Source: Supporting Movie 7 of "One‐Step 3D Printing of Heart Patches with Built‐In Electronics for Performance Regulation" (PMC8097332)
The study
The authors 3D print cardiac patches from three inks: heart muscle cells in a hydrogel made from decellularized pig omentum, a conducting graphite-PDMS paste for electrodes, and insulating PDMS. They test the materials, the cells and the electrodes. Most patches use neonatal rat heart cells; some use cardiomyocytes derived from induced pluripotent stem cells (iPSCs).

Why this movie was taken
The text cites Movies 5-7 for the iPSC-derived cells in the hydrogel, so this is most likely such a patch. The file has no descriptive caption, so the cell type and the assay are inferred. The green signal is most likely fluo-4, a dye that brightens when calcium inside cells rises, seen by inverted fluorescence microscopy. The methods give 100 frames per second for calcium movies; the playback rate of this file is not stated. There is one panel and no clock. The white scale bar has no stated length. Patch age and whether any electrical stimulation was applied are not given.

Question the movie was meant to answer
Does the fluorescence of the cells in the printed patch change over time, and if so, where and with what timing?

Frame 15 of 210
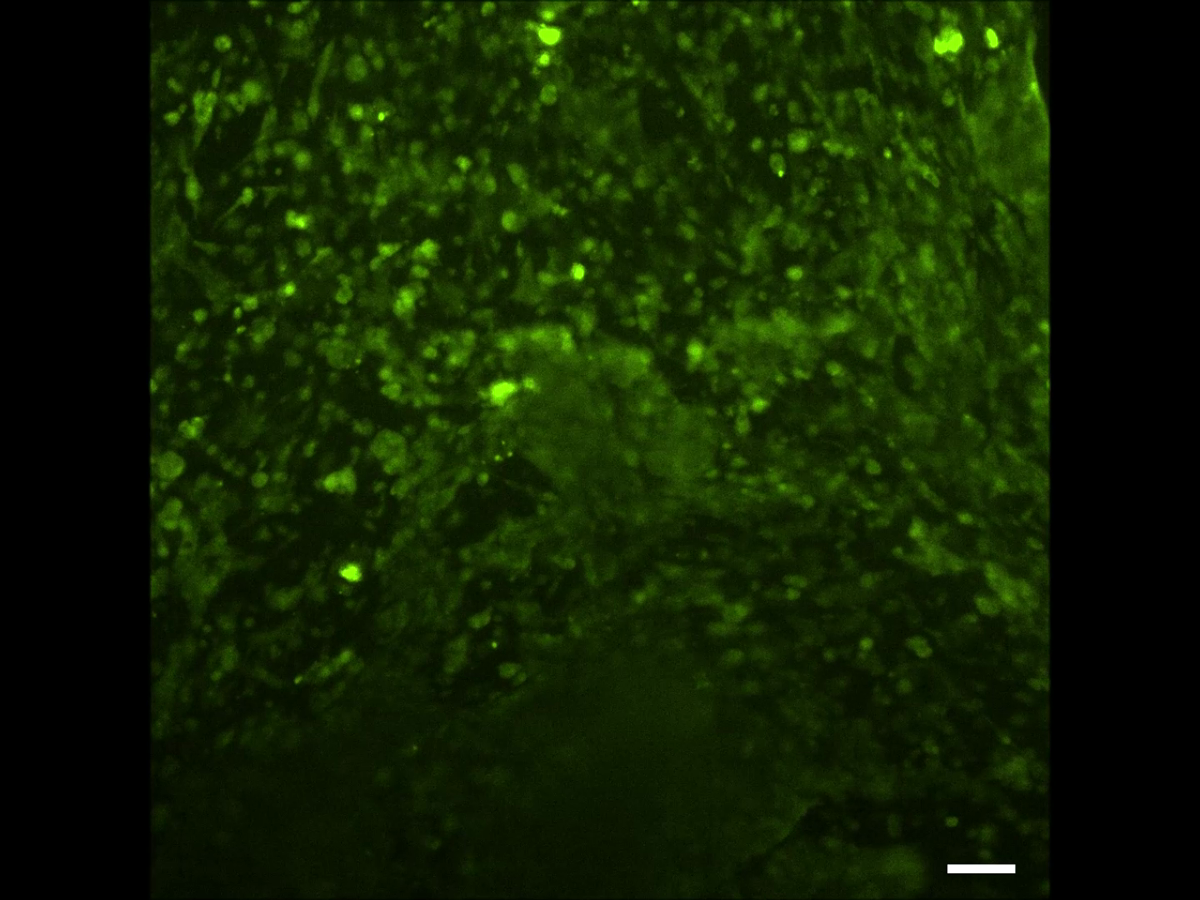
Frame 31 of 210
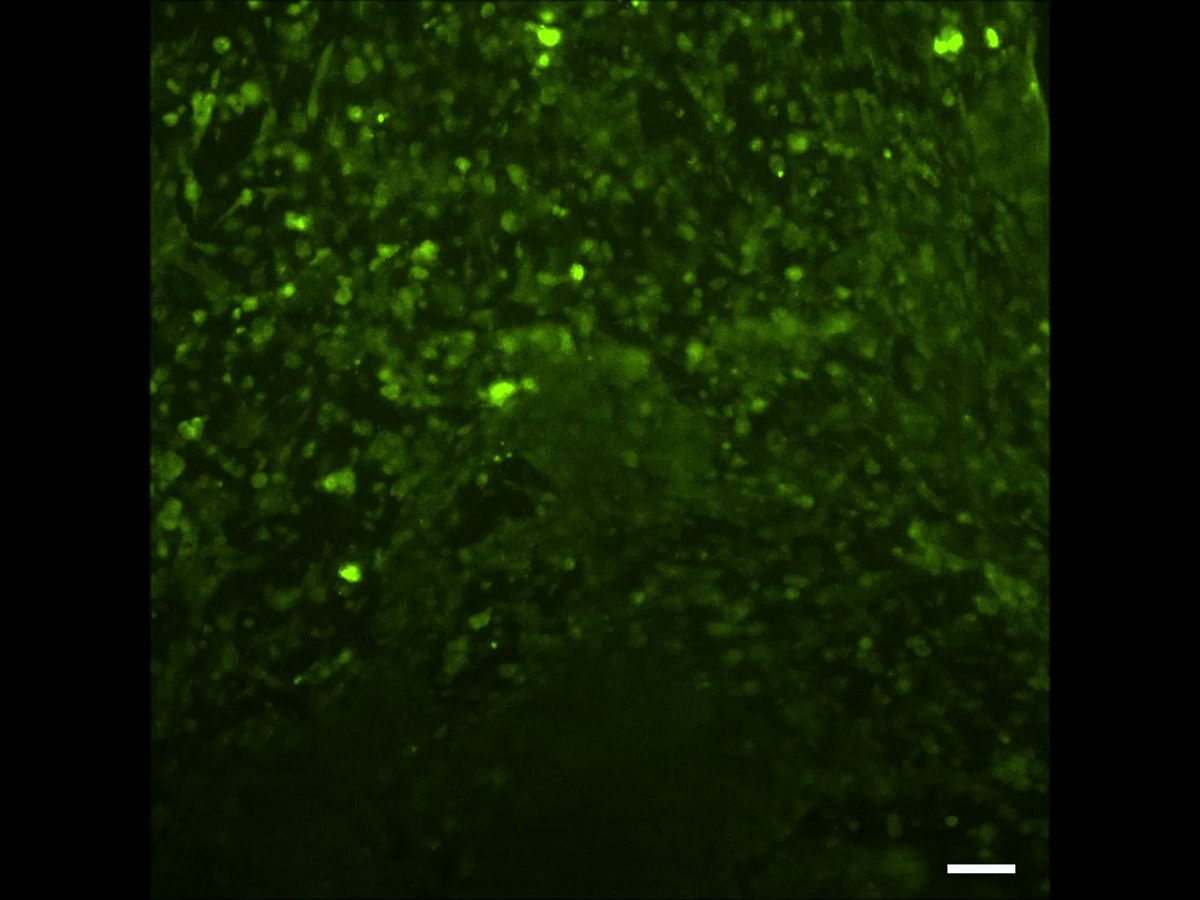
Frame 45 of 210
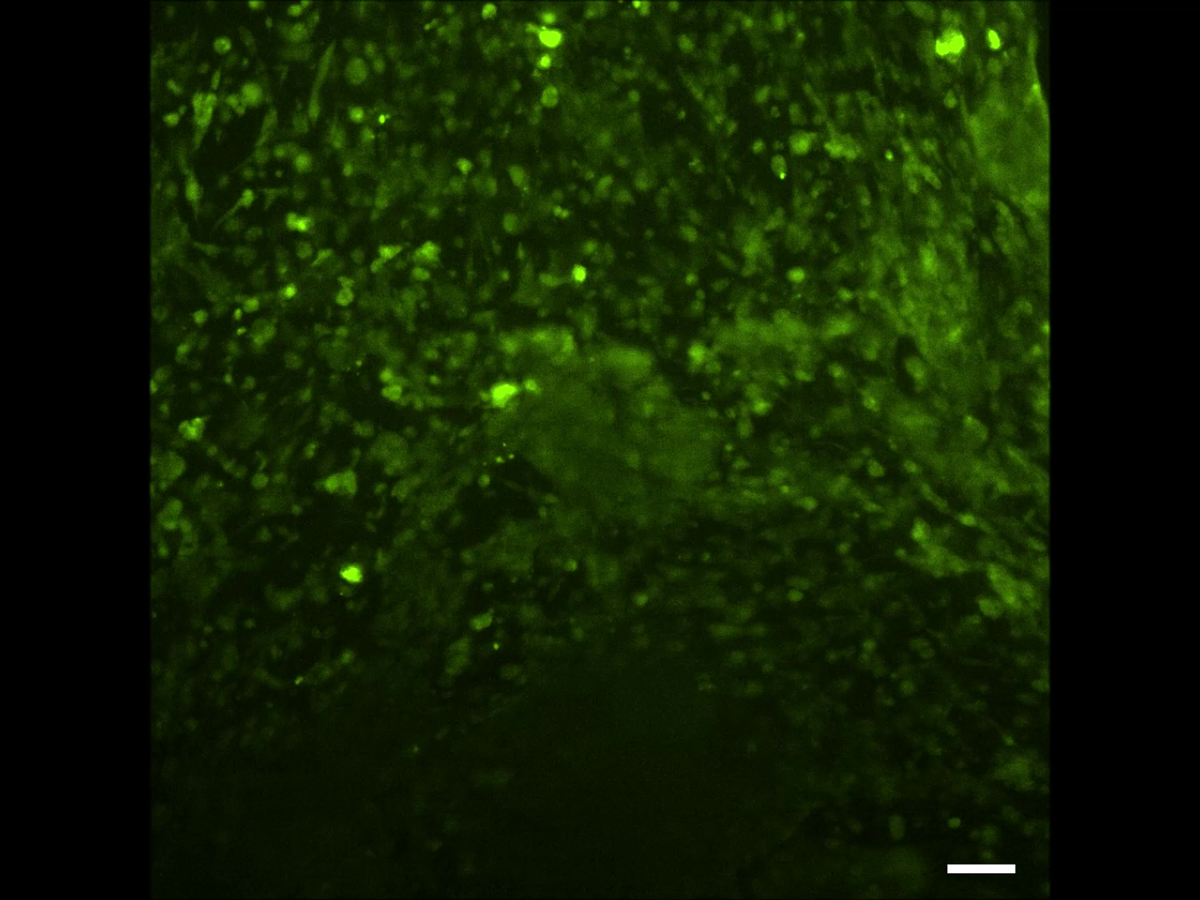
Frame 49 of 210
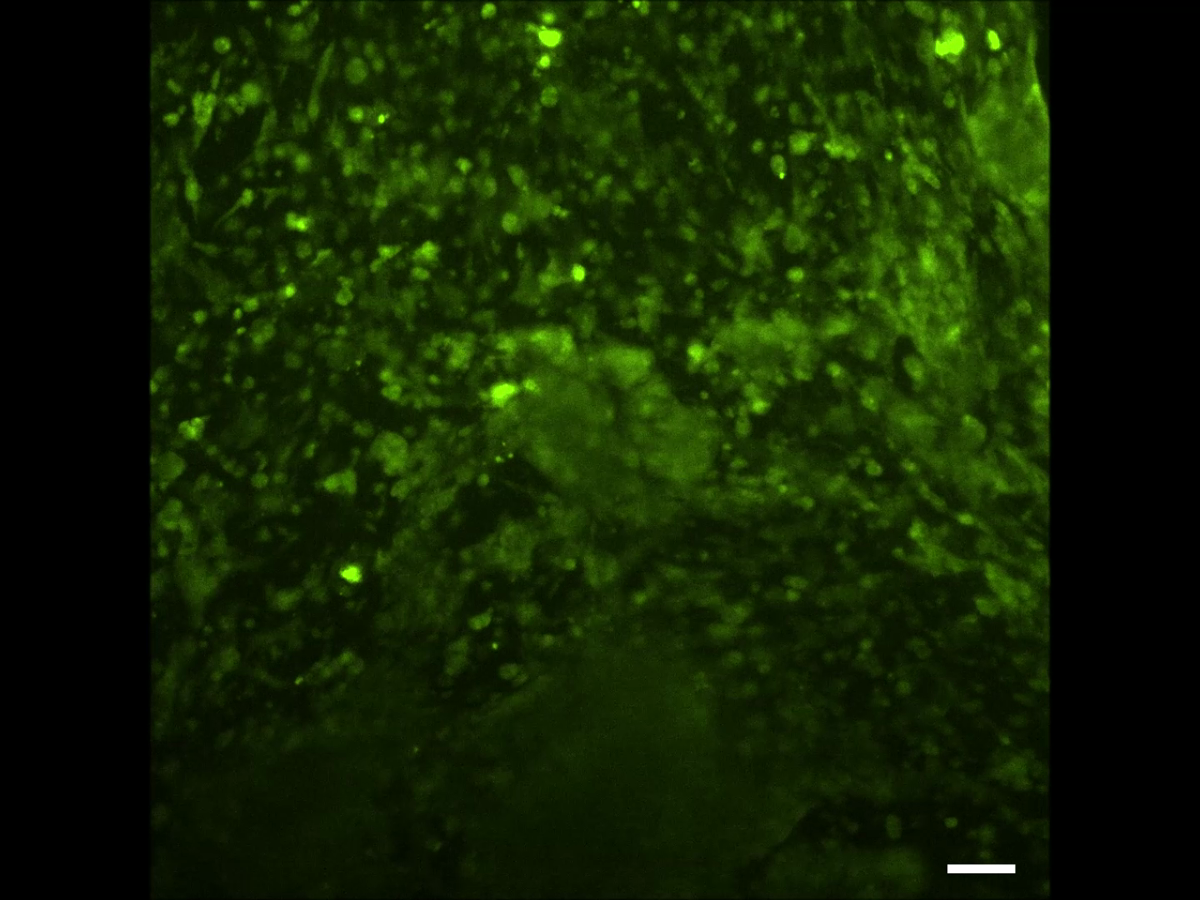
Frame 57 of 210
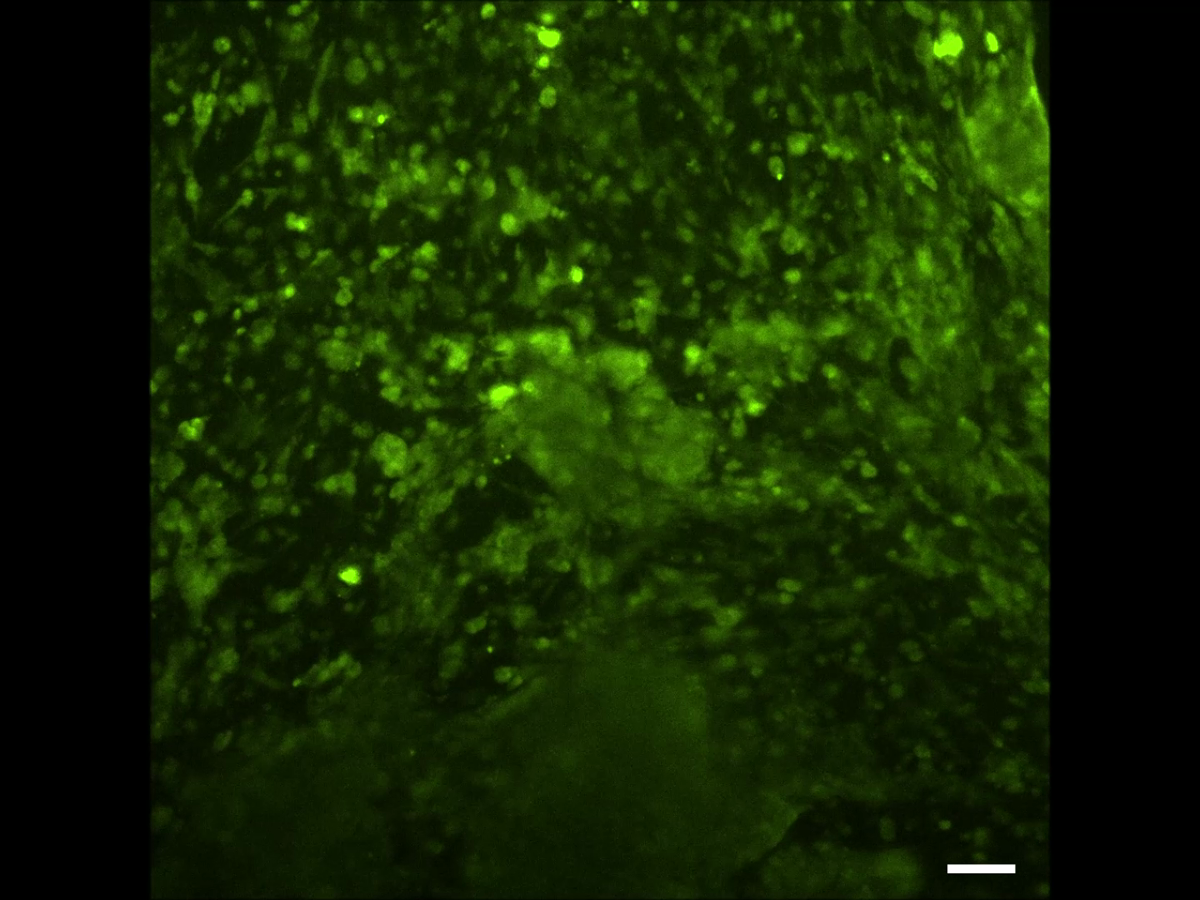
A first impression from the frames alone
Metronomic clump with a strict 2:1 response in the neighbouring flank. Seen: the clump brightens at 13, 37, 61, 85, 109, 133, 157, 181 and 205, always 24 frames apart. The flank starts near 41, 89, 137 and 184, three to four frames after alternate clump beats, and stays in recovery at the others. Known: a fast source beside slower or longer-refractory tissue can give 2:1 exit block. Inference: flank refractoriness lasts beyond about 20 frames after its onset but less than about 48. The absence of visible jitter is unusual for a few immature cells, so a larger tissue out of view or local pacing is possible.

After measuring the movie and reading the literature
Fast clump, neighbours fire every second beat
In one printed patch of stem-cell heart tissue, a small clump of cells flashes with calcium at twice the rate of the tissue beside it, which lights up shortly after every second flash in two recordings of the same spot; whether the clump drives the tissue was not tested.

What is not tested comes first. Nobody ablated the clump, measured voltage or widened the field, so that the clump drives the flank, and why beats are skipped, remain inferences. The one causal check available, the direction in which the flank lights up, did not single out the clump: its lower end leads in 3 of 4 main-movie beats and 4 of 4 Movie 6 beats, but one of these follows a wave from elsewhere, and the left side tends to lead the right.

What is seen is firm for one clump and one flank. In the main movie the clump starts nine times, every 24.04 frames; the flank starts four times, about 48 apart. At 4 of 4 intervening clump beats checked, the flank merely goes on recovering. Movie 6 is the same field at lower magnification: the clump beats every 23.29 frames, the flank every 46.70. Clump precedes flank in 8 of 8 flank beats, 6 of 8 without a competing wave.

I favour a fast local pacemaker with 2:1 exit (about 0.55). Clump beats 16-21 frames after flank onset fail; later ones are followed by a flank beat. After one early flank beat in Movie 6, the next returned to the clump's phase, about 1.4 frames later than a free-running flank would. That is a single event.

Measurements against it: the lead shortens from 4.35 to 3.2 frames in the main movie and is 4.9-7.2 in Movie 6, so the coupling is not strict. An independent flank would fall this close to 2:1 about 6% of the time, and if temperature or frame timing changed both rates, Movie 6 adds little. The last main-movie flank beat coincides with a wave from the dome, probably a fusion. 'No jitter' holds only to about a third of a frame. An off-screen source is not excluded. Pacing is unlikely: the supplement says spontaneous.

The paper reports neither clump nor ratio. Figure S7c, labelled as Movie 7, fits three Movie 6 areas within about one frame without any shift; in Movie 7, four-beat areas miss by 8-11. A ten-frame shift would rescue one trace but not the other two. One plotted trace is thus probably this flank without its faster neighbour. The time bar implies about 30 frames per second, so about 0.8 s per clump beat (inference).

N:M locking in iPSC heart cells is known (PMC12900431), as is imperfect exit from small pacemakers (PMC6864514). What remains is one spontaneous example in one printed patch.

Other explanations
1. Flank is its own pacemaker, near 2:1 by chance or weakly entrained (about 0.24). For: steady lead drift of about 0.4 frame per beat in the main movie; lead differs between recordings; entry direction does not single out the clump. Against: a flank period drawn from 40-56 frames falls within 0.5 frame of 2:1 about 6% of the time in one movie (0.4% in both if independent; but if a common change such as temperature or frame timing sped up both, Movie 6 adds no new test); return to clump phase after one early beat (n = 1). 
2. Hidden larger source, off the right edge or out of focus, drives clump 1:1 and flank 2:1 (about 0.14). For: clump close to the border. Against: flank is earlier on its left than its right; lobe B is earliest at x about 980, later at 1030. Not excluded. 
3. Motion or compression artefact (about 0.03). Against: flashes at 13, 61, 109, 157 come when the flank is not starting; lobe B's signal survives registration; compression steps are about every 30 frames. 
4. Electrical pacing (about 0.02). Against: captions say spontaneous; different areas run at different rhythms. 
5. Flank drives clump (about 0.02). Against: clump leads, keeps beating between flank beats, and lobe B intervals do not alternate consistently.

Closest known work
Nearest: PMC12900431 (opened): human iPSC-cardiomyocyte spheroids paced by light-driven HEK spheroids show N:M locking; its parasystole model gives 2:1 locking with blocked beats. Same: N:M rhythms and refractory block in iPSC heart cells. Differs: pacing imposed, not a spontaneous clump inside one tissue. 
PMC6864514 (opened): TBX18 pacemaker spheroids next to rat monolayers, counting the share of beats that leave the source. Same: small source, larger sink, imperfect exit. Differs: engineered cells; no stable 2:1 in passages read. 
PMC4452796 (opened): several spontaneous sites in rat monolayers; no 2:1 exit in passages read. 
PMC4710702 (opened): regional calcium synchrony in iPSC clusters; no locking ratio in passages read. 
PMC6548966 (not opened, search result): same laboratory's earlier printed patch. 
Left as new: only the setting, one spontaneous 2:1 pair in one printed iPSC patch.

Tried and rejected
Entry-direction test: did not single out the clump. Response at blocked beats: none in 4 of 4, though the fall slows each time, as ordinary recovery would. Compression or repeated frames: differences never zero, steps near every 30 frames. First registration script failed on a software option, rerun. Whole-clump box: interval SD 0.83, judged leakage. Bright cell at x 495, y 380 scored high at 24 frames but its times are irregular, probably movement. Spot at x 1030, y 770 was not a clean beat. S7c match: the first comparison penalised traces without four beats, so it was rerun without that rule and with shifts; loose matches in Movie 7 (3.0-5.5 frames) came only from noisy traces with 8-16 peaks. Searches for 2:1 block in iPSC cultures gave no direct match.

